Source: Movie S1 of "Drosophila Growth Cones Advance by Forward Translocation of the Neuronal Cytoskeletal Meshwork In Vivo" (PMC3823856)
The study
The authors ask how the growth cone and axon of Drosophila neurons behave mechanically during axonal elongation, in culture and in the embryo. They use docked mitochondria (those attached to the cytoskeleton rather than carried by fast transport, which runs at roughly 0.1-1 µm/s) as position markers for the axon's internal meshwork.

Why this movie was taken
It is part of the culture experiments comparing two coatings. Wild-type (w1118) primary embryonic Drosophila neurons were grown on poly-ornithine (upper pair of panels) or on DECM, Drosophila extracellular matrix proteins collected from Kc167 cells (lower pair). In each pair the top strip is phase contrast, showing cell bodies and axon, and the bottom strip is MitoTracker Red fluorescence, shown in grey, labelling mitochondria; cell bodies appear saturated. Imaged at room temperature with a 40x objective, one frame per min for about 1 h; the clock is printed at top left. Scale bar 20 µm.

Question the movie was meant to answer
What do the axon tip and the mitochondria along the axon do over the hour, relative to the substrate, and does this differ between the two coatings?

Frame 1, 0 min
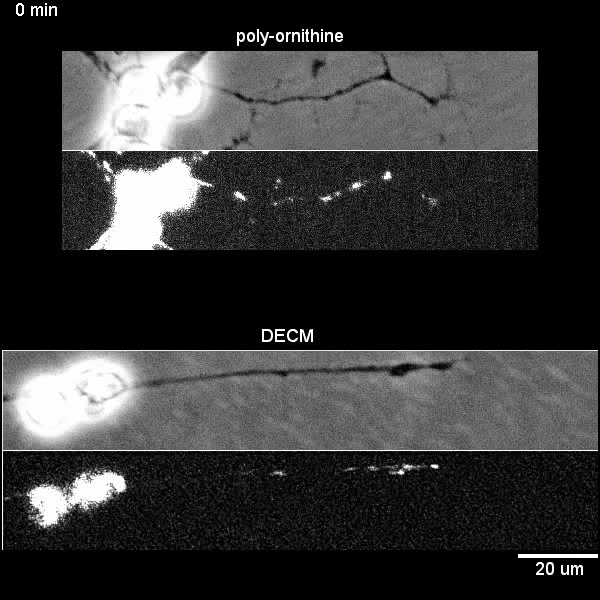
Each neuron has sent out an axon from a cell body in a small clump. The axon is a bundle of microtubules sheathed in cortical actin, tipped by a growth cone whose actin and myosin pull against whatever it adheres to. Mitochondria ride the microtubules by kinesin and dynein, but many dock, and a docked one moves only if the meshwork holding it moves. The experiment can therefore separate two ways of lengthening: new material added at the tip while the shaft stays still, or the meshwork itself being carried forward and stretched. Adhesion could shift that balance, since poly-ornithine binds membrane by charge while DECM should offer ligands for receptors such as integrins.

On poly-ornithine, the axon runs about 60 µm, bending at a branch point and bearing fine side processes, which suggests it is held at several places. MitoTracker marks mitochondria spaced along it, including at the branch and near the tip. On DECM, the axon is longer, about 85 µm, and nearly straight, as if under tension, with a swollen distal region. Its mitochondria crowd into that region, with few detectable near the cell body. One frame cannot tell which are docked, or whether either axon is growing.

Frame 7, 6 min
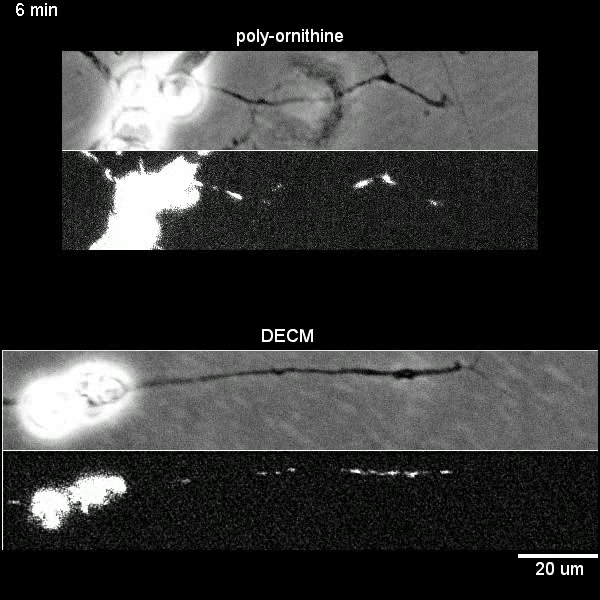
Over these six minutes fast transport dominates, and slow movement of the meshwork is hard to separate from it. On poly-ornithine the axon shaft holds its shape and the branch point stays put. The terminal thickening spreads roughly 1.5 µm outward along a process already there, but the tip gains no reach and the mitochondrion inside stays put. Mitochondria leave the middle of the shaft and gather toward the branch, probably carried by motors because neighbours move differently and the axon does not follow them. A floating body crosses the shaft at the end, so the loss of signal there at 6 min is not reliable.

On DECM the tip advances about 2 µm, sending out fine filopodia-like processes, and the most distal mitochondrion moves about 3 µm forward with it in steps of 1.5 µm or less, so it could be carried rather than transported. The small shaft swelling stays nearly in place. The distal swelling slims and its mitochondria spread into a line, which could reflect stretching or just motor-driven rearrangement. A mitochondrion newly evident near the cell body is probably in transit. Only the DECM tip clearly gains ground, too small a difference yet to credit to the coating.

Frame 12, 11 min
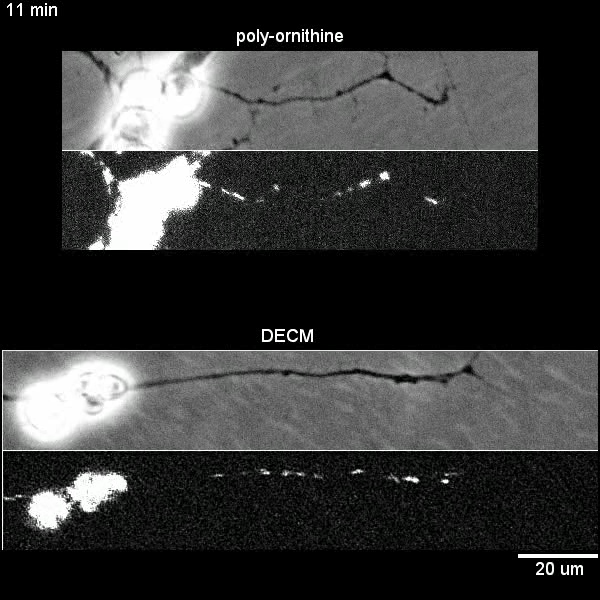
On DECM the growth cone keeps advancing, about 2 µm in five minutes, and broadens into a triangular tip with filopodia to either side, probably probing for new adhesions. Behind it the distal axon, nearly straight before, develops shallow kinks. It is therefore not uniformly taut; local slack or bending by its internal forces could explain this. The shaft swelling lies about 1 µm farther forward, a possible hint of meshwork movement but too small to trust yet. The distal line of mitochondria breaks into separate clusters while others populate the mid-shaft, so transport is still redistributing them.

On poly-ornithine the branch point and its mitochondrion stay fixed, consistent with docking in a stationary shaft. The elongated mitochondrion near the cell body is not docked: it slides about 3 µm inward by 9 min and is back by 11 min, as slow motor transport can do. The growth cone turns up a short hook with little net advance. The mid-shaft remained empty after the floating body left, so that earlier clearing was real; small mitochondria then reappear just proximal to the branch, probably by motor transport.

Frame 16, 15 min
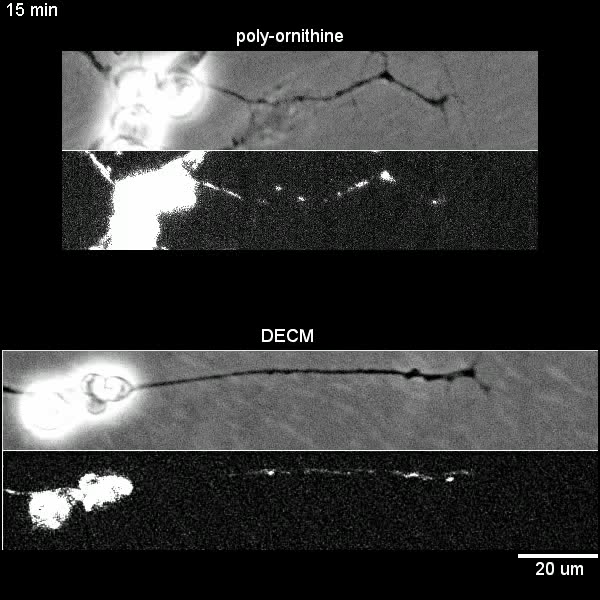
On DECM, the axon is drawn straight again, so the tension along it has probably risen. The shallow kinks persist to 13 min, then disappear by 14 min while the growth cone advances only about 1 µm. The distal thickening shifts forward by roughly 2 µm, although it also changes shape, and the near edge of the cell body moves about 1 µm toward the axon. A pull from the growth cone, now anchored by diverging filopodia, could explain this; so could actomyosin contraction within the shaft taking up slack. The mitochondria line up along the straightened shaft, so small forward shifts of individual ones, about 1 µm, cannot yet be credited to elongation.

On poly-ornithine, the branch and its docked mitochondrion remain fixed. The hooked growth cone reopens into a small fan with filopodia but gains almost no ground. Mitochondria re-enter the mid-shaft, one apparently stepping about 3 µm toward the cell body in the last minute, as expected of motor transport through a stationary shaft.

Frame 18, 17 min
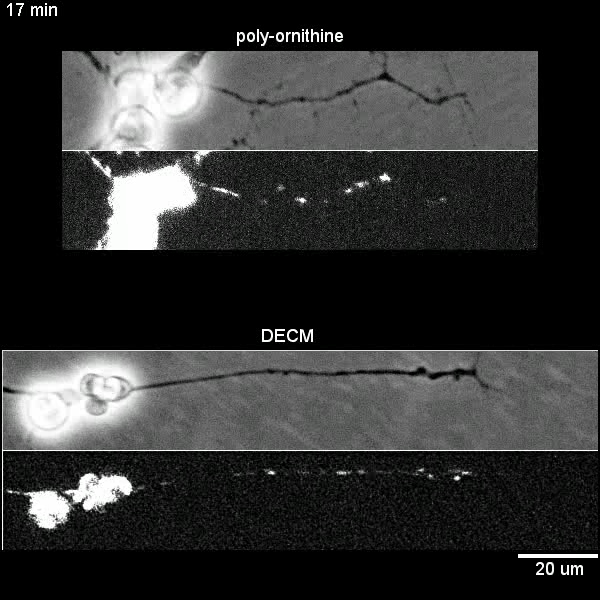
On poly-ornithine the growth cone has made its largest gain so far by extending from its tip, while the shaft behind it holds still. A thin process grows about 5 µm beyond the old terminal thickening, mostly in the first minute, and darkens, probably as cytoplasm fills one of the fan's filopodia. The old thickening, the branch point and its docked mitochondrion stay fixed, as do two mitochondria in the mid-shaft. No mitochondrion is detectable in the new segment, so it has outrun the organelles; whether it is stable is unclear.

On DECM the pattern differs. The distal swelling and the bright mitochondrion near the tip each move forward about 2 µm in two steps, yet the growth cone gains less than 1 µm and the mid-shaft mitochondrion at the small swelling stays put. The distal meshwork may be advancing while the proximal shaft is held, but because the swelling closes on the tip, cytoplasmic flow or motor transport remains possible. A mitochondrion appears near the cell body in passing, probably in transit.

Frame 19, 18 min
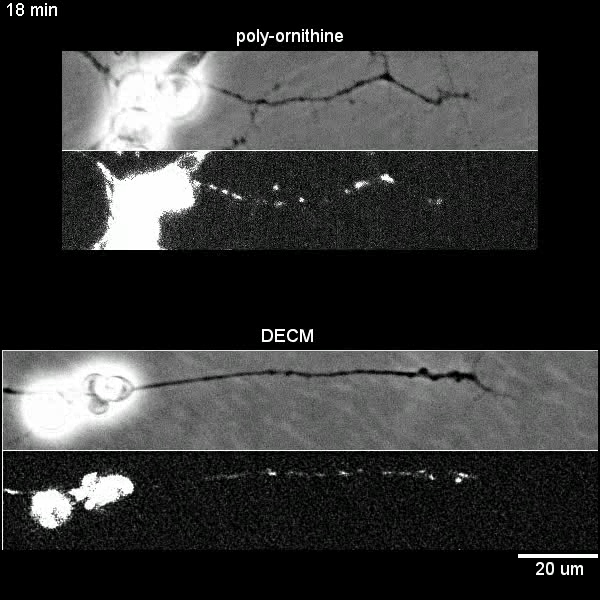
On DECM the growth cone extends one of its two filopodia without giving up the other. The growing filopodium reaches about 4–5 µm farther in a minute, and the thick axon end swings toward it, probably pulled by its new attachment; the opposite filopodium is fainter but still present. Distal mitochondria move forward only about 0.5 µm, but the cell bodies and mid-shaft swelling shift as much, so this is no evidence of meshwork advance. The mitochondrion near the cell body disappears and another appears about 12 µm farther out; if it is the same one, its speed (0.2 µm/s) fits motor transport.

On poly-ornithine the new terminal segment persists and thickens, sprouting a small side process near its base, but still contains no detectable mitochondria. The mid-shaft mitochondrion stays put. What looked like one long mitochondrion near the cell body is now three in a row, either already a chain or newly separated; a focus change prevents deciding. Another, present beside the shaft since the start, probably lies in a side process.

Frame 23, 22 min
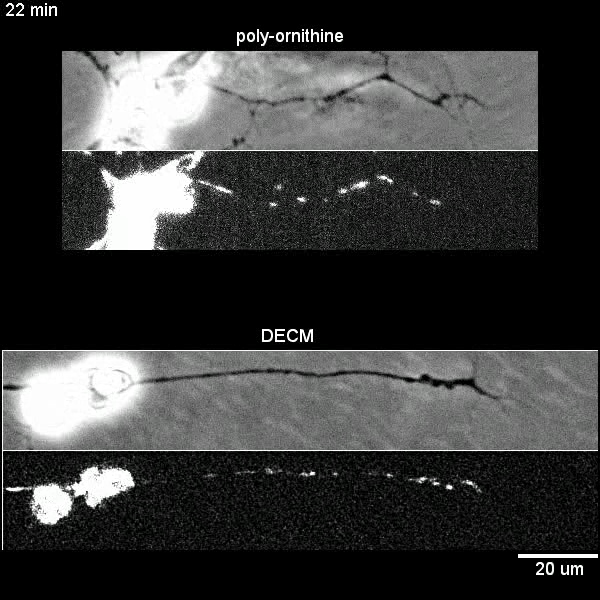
On DECM the growth cone is turning its longer filopodium into new axon while the opposite one persists. The filopodium gains little length, but its base thickens and darkens. The most distal mitochondria advance about 2–4 µm and bend into that base, while another, in a small nub on the shaft just behind, slips back about 2 µm, so the two cannot both be riding one advancing meshwork. Organelle entry suggests that microtubules have invaded the base, but cannot separate motor transport from local advance. The distal shaft and its swelling swing sideways by about 1.5 µm toward the new process with little forward shift, probably under its pull; a persistent mid-shaft mitochondrion stays put.

On poly-ornithine the tip explores again, curving about 3 µm onward with filopodia around it. Its branch and mid-shaft mitochondria stay nearly fixed. A mitochondrion brightens at the base of the new segment, and another appears between branch and tip, probably in transit, but none is detectable beyond. The chain near the cell body closes into a continuous line, by touching or fusing, while its outer end withdraws steadily by about 2 µm, another sign that this one is not docked.

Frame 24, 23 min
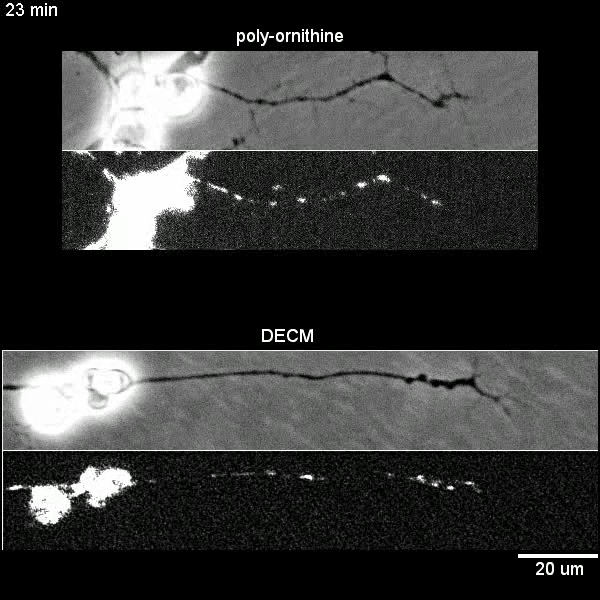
On poly-ornithine the growth cone loses ground as the end of its curved exploratory process withdraws about 3 µm, leaving a short spur with filopodia beyond the old thickening, so that outer reach was probably weakly attached. The shaft does not recoil: the branch point, the mitochondrion at the segment's base and the mid-shaft ones hold position. Motor transport continues through it, as a mitochondrion between branch and base moves about 2–3 µm tipward. Near the cell body, the continuous line separates into pieces, the outermost bright one lying 1–2 µm farther out. The earlier joining was therefore probably close contact, although brief fusion followed by fission remains possible. A fine side process is now visible where I suspected one held the off-shaft mitochondrion.

On DECM the new process keeps its thickened base while its end forks into filopodia, one reaching about 4 µm farther. The distal mitochondria shift by 1 µm or less, so this is exploration at the tip without detectable meshwork advance.

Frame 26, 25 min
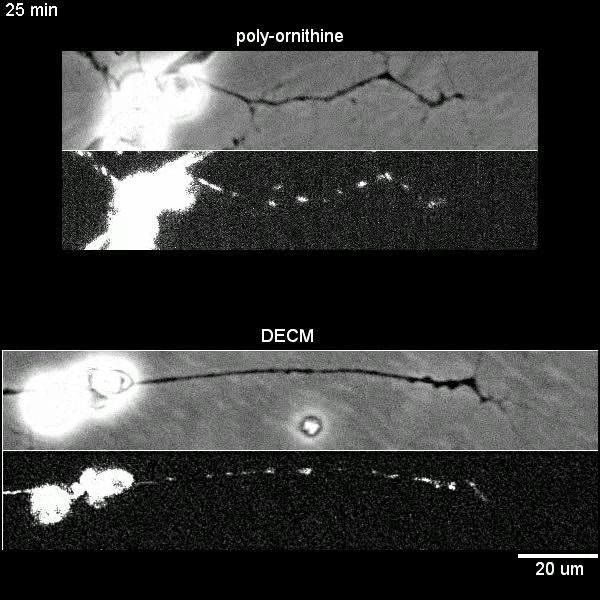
On DECM the mid-shaft is straightening its path, as though a local attachment had let go or tension had taken up slack. A shallow dip persists to 24 min, then is gone a minute later, leaving a smooth arc. The mid-shaft mitochondrion moves sideways about 1 µm with the shaft but stays put along its length, so it is probably docked. Unbending frees well under 1 µm of length, and the arc shows the axon is not simply pulled straight. A floating body arrives nearby, so fluid flow could have helped. At the tip, the most distal mitochondrion goes about 3 µm deeper into the new process, whose base thickens, while those in the swelling move under 1 µm. This favours local transport or distal stretching over advance of the whole meshwork.

On poly-ornithine the branch and mid-shaft mitochondria remain fixed. The growth cone rebuilds its spur, which thickens and regains about 1 µm, while its filopodia keep rearranging. Signal at the spur's base spreads slightly outward.

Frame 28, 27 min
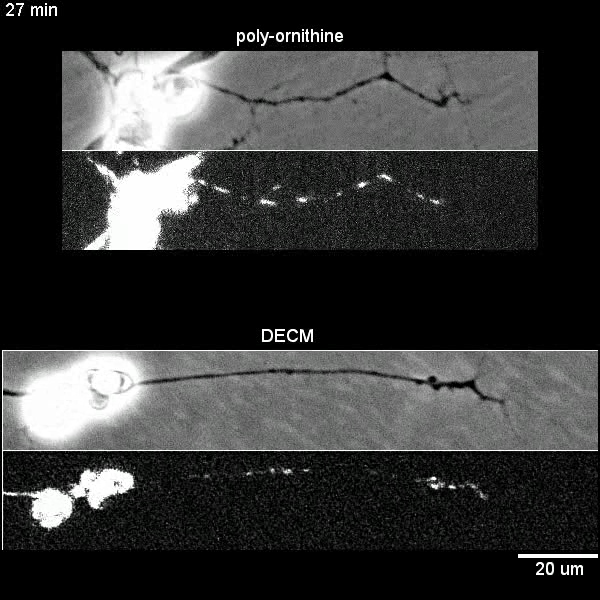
On DECM the growth cone builds axon ahead of its organelles. In the first minute the chosen process thickens and darkens along a former filopodium, about 4–5 µm farther out, then holds. The most distal mitochondria and the bend where the process leaves the shaft barely move, which fits tip assembly or cytoplasm filling better than meshwork advance. Behind the bend, the swelling gathers into a round bulge and its mitochondria crowd there; since the bend stays fixed, this is local compaction. The mid-shaft mitochondrion remains docked. The floating body crosses the axon without deflecting it, weakening my suggestion that flow helped straighten it.

On poly-ornithine motor transport is clear: a mitochondrion travels about 7 µm outward along the proximal shaft in two minutes and ends against a stationary one. Another moves about 3–4 µm from the branch toward the tip. The branch stays fixed while the terminal thickening shifts about 2 µm outward and the spur thins and bends, so the growth cone is probably reorganising rather than pulling the shaft.

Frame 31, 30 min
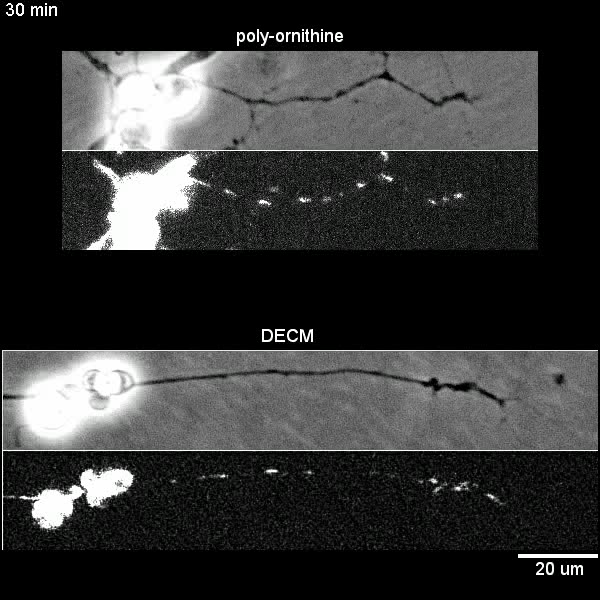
On both coatings the axons are now consolidating the ends their growth cones built earlier, filling them with cytoplasm and mitochondria. On poly-ornithine the old terminal thickening thins by 29 min as the spur beyond it thickens, and a mitochondrion moves about 4 µm into that spur, the first clearly detected there, implying that microtubules have probably invaded it. The tip gains about 2 µm while the branch stays fixed, so transport or local flow explains this better than shaft advance. Another mitochondrion appears in the side process above the branch, so that process probably holds microtubules too.

On DECM the competing filopodium disappears and the bend straightens into the chosen process, probably as an attachment releases. The leading mitochondrion moves about 3 µm nearer the tip, mostly between 28 and 29 min, without clear net tip advance. The round bulge and a mid-shaft mitochondrion stay within about 0.5 µm, so the whole meshwork is not moving detectably. More proximal mitochondria rearrange, probably by motors.

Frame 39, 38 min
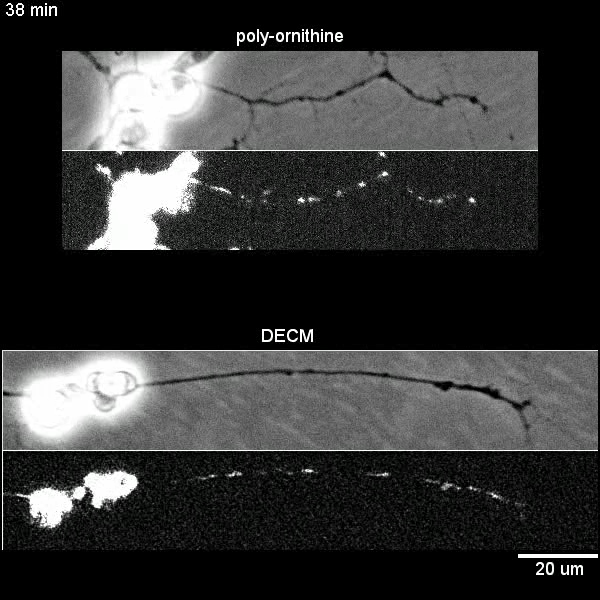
On DECM the distal axon now advances as well as the tip, the clearest hint yet of bulk meshwork movement. The growth cone gains about 5–6 µm, mostly by 35 min, and forks as it goes: by 33–34 min one process bends sharply away while a shorter one points ahead. Behind it, the round bulge creeps forward about 3 µm as its mitochondria spread into a line, and a faint shaft swelling 15 µm nearer the cell body moves about 2 µm. A mitochondrion just beyond the mid-shaft swelling, and that swelling itself, stay within about 1 µm. Movement therefore grows from the middle of the axon toward the tip, as expected if the growth cone stretches the distal meshwork, although the bulge also flattens, so cytoplasmic flow could contribute. On the other side, the cell-body edge and a mitochondrion in the proximal shaft shift 1–2.5 µm toward the still middle.

On poly-ornithine the branch and the spur's base stay fixed while the spur lengthens. Its leading mitochondrion creeps out about 4 µm by 35 min, then stalls in a thickening as the tip curves 2–3 µm onward. This could be local stretching or slow transport, confined to the end. Nearer the cell body, a mitochondrion appears in the lower side process and moves outward, so that process probably contains microtubules.

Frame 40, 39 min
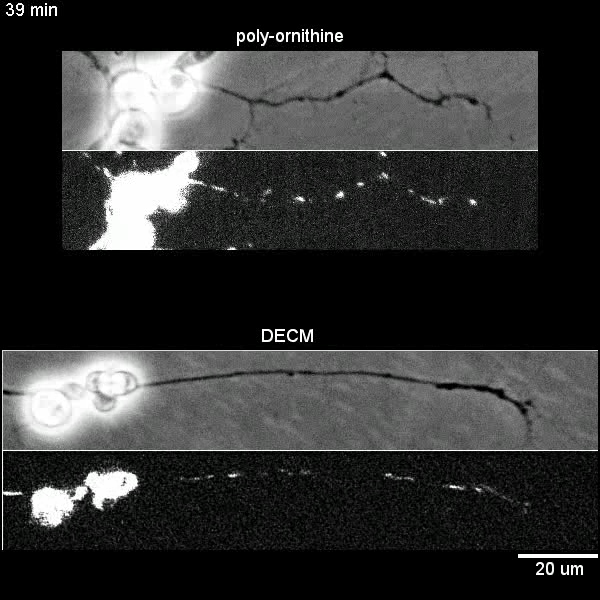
On DECM the distal axon reshapes as its slow creep continues, too little in one minute to separate the two. The round bulge flattens into an even cord while the thickening nearer the tip lies about 1–1.5 µm farther forward, yet the fork it approaches barely moves; local flow could explain this, but a bright mitochondrion in the shaft behind also edges forward by about 0.5–1 µm, the pace of the preceding minutes. The bulge's mitochondria stretch into a line along the cord. A dimmer mitochondrion that trailed the bright one is gone, and another now lies ahead of it, so motors probably carried it past a docked neighbour while a more proximal mitochondrion stays put.

On poly-ornithine the growth cone extends a thin, hooked process about 3 µm beyond the last thickening. That thickening and its mitochondrion stay in place, as do the branch and the spur's base, so this is growth at the tip, with no mitochondrion detectable in the new part. The elongated mitochondrion near the cell body slips about 1 µm inward through a stationary shaft, probably by slow transport.

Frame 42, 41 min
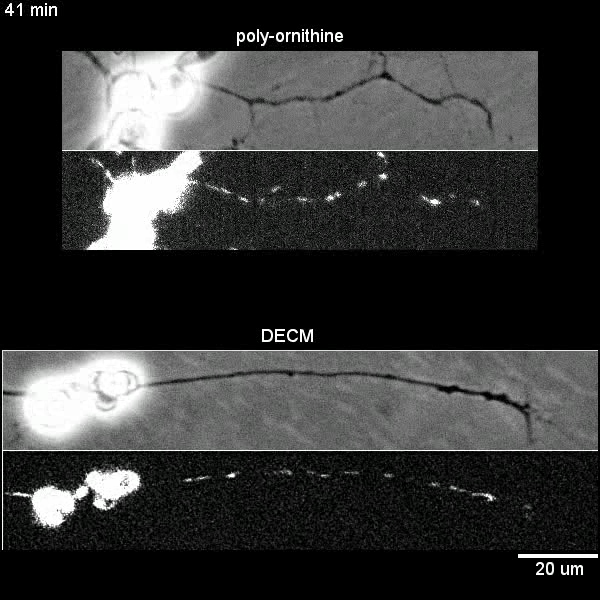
On DECM the distal axon is drawn straight between its shaft and the fork, probably because the growth cone's downward process now pulls on it: that process straightens while the distal shaft swings sideways by about 1–1.5 µm. The fork stays put as it sends out another thin process, so there is no clear advance. The even cord gathers back into two bulges, and the mitochondrial line withdraws about 4–5 µm from the fork, mostly in the first minute, leaving a faint mitochondrion there. In the shaft behind, the bright mitochondrion holds within 0.5 µm while its dimmer companion is again behind it, as if motors had carried it back past a docked one. A proximal mitochondrion also stays within 0.5 µm, consistent with docking in a stationary shaft.

On poly-ornithine the hooked process lengthens about 3 µm and thickens as the thickening behind it flattens, so cytoplasm probably fills it. The mitochondrion there and the branch barely move, again indicating tip growth. Near the cell body, the elongated mitochondrion's outer end runs about 5 µm outward and separates, reversing its earlier inward slip.

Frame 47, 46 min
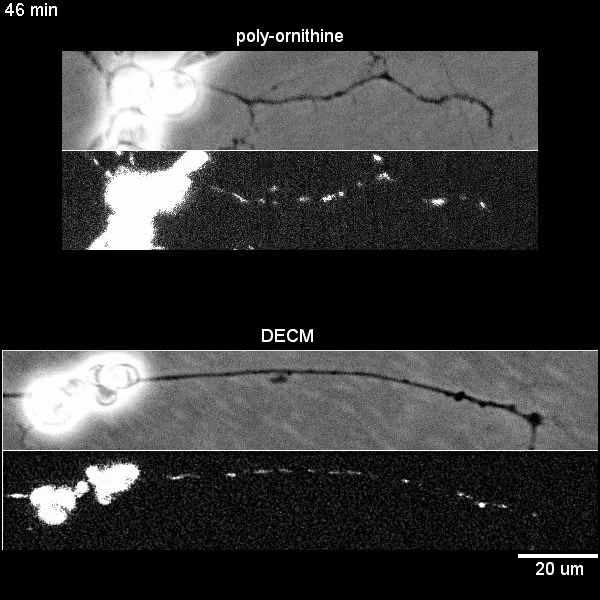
On DECM the distal axon moves forward as a unit, now at its fastest and the strongest sign yet of bulk meshwork advance. A small shaft swelling and the mitochondrion in it creep about 4 µm tipward together, mostly between 42 and 45 min, while the bulge and the fork ahead each shift roughly 3 µm, partly sideways toward the downward process. A proximal mitochondrion and the mid-shaft swelling stay put, so the shaft between moving and stationary parts has probably stretched, pulled by that process. Advance of several structures together fits this better than motors moving individual mitochondria, although straightening contributes a little. The fork condenses into a dark node; its forward process, clear at 44–45 min, is faint by 46 min but not lost, so the downward path is favoured without being final. Near the cell body, mitochondria still come and go in transit.

On poly-ornithine the growth cone stalls: its end shortens by 43 min, then recovers without net gain. The leading mitochondrion steps about 2 µm outward in the first minute and stops, while the branch and the spur-base mitochondrion remain fixed.

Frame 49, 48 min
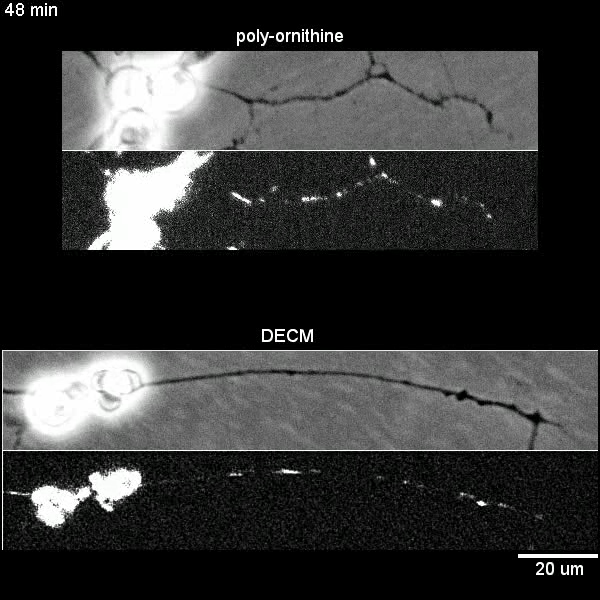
On DECM the growth cone strengthens its forward process: this darkens and extends about 5 µm ahead of the node while the downward one persists. The distal axon's creep is not detectable over these two minutes. The bulge and node shift by 1 µm or less, about as much as the cell body, and mitochondria in and behind the bulge stay nearly fixed, so either the advance has paused or it is too slow to resolve in so short a time. Opposing attachments could now balance the earlier pull. Mitochondria in the proximal and middle shaft still rearrange, probably by motors.

On poly-ornithine the leading mitochondrion rounds the hooked end, moving about 3 µm into a darkening terminal thickening, from which a faint process reaches farther out. The branch and spur-base mitochondria stay fixed, favouring local transport and tip exploration over shaft advance. At the branch, a side process swings about 1.5 µm sideways with its mitochondrion and meets the shaft at a second point, closing a small loop, probably through tension and adhesion along the membranes.

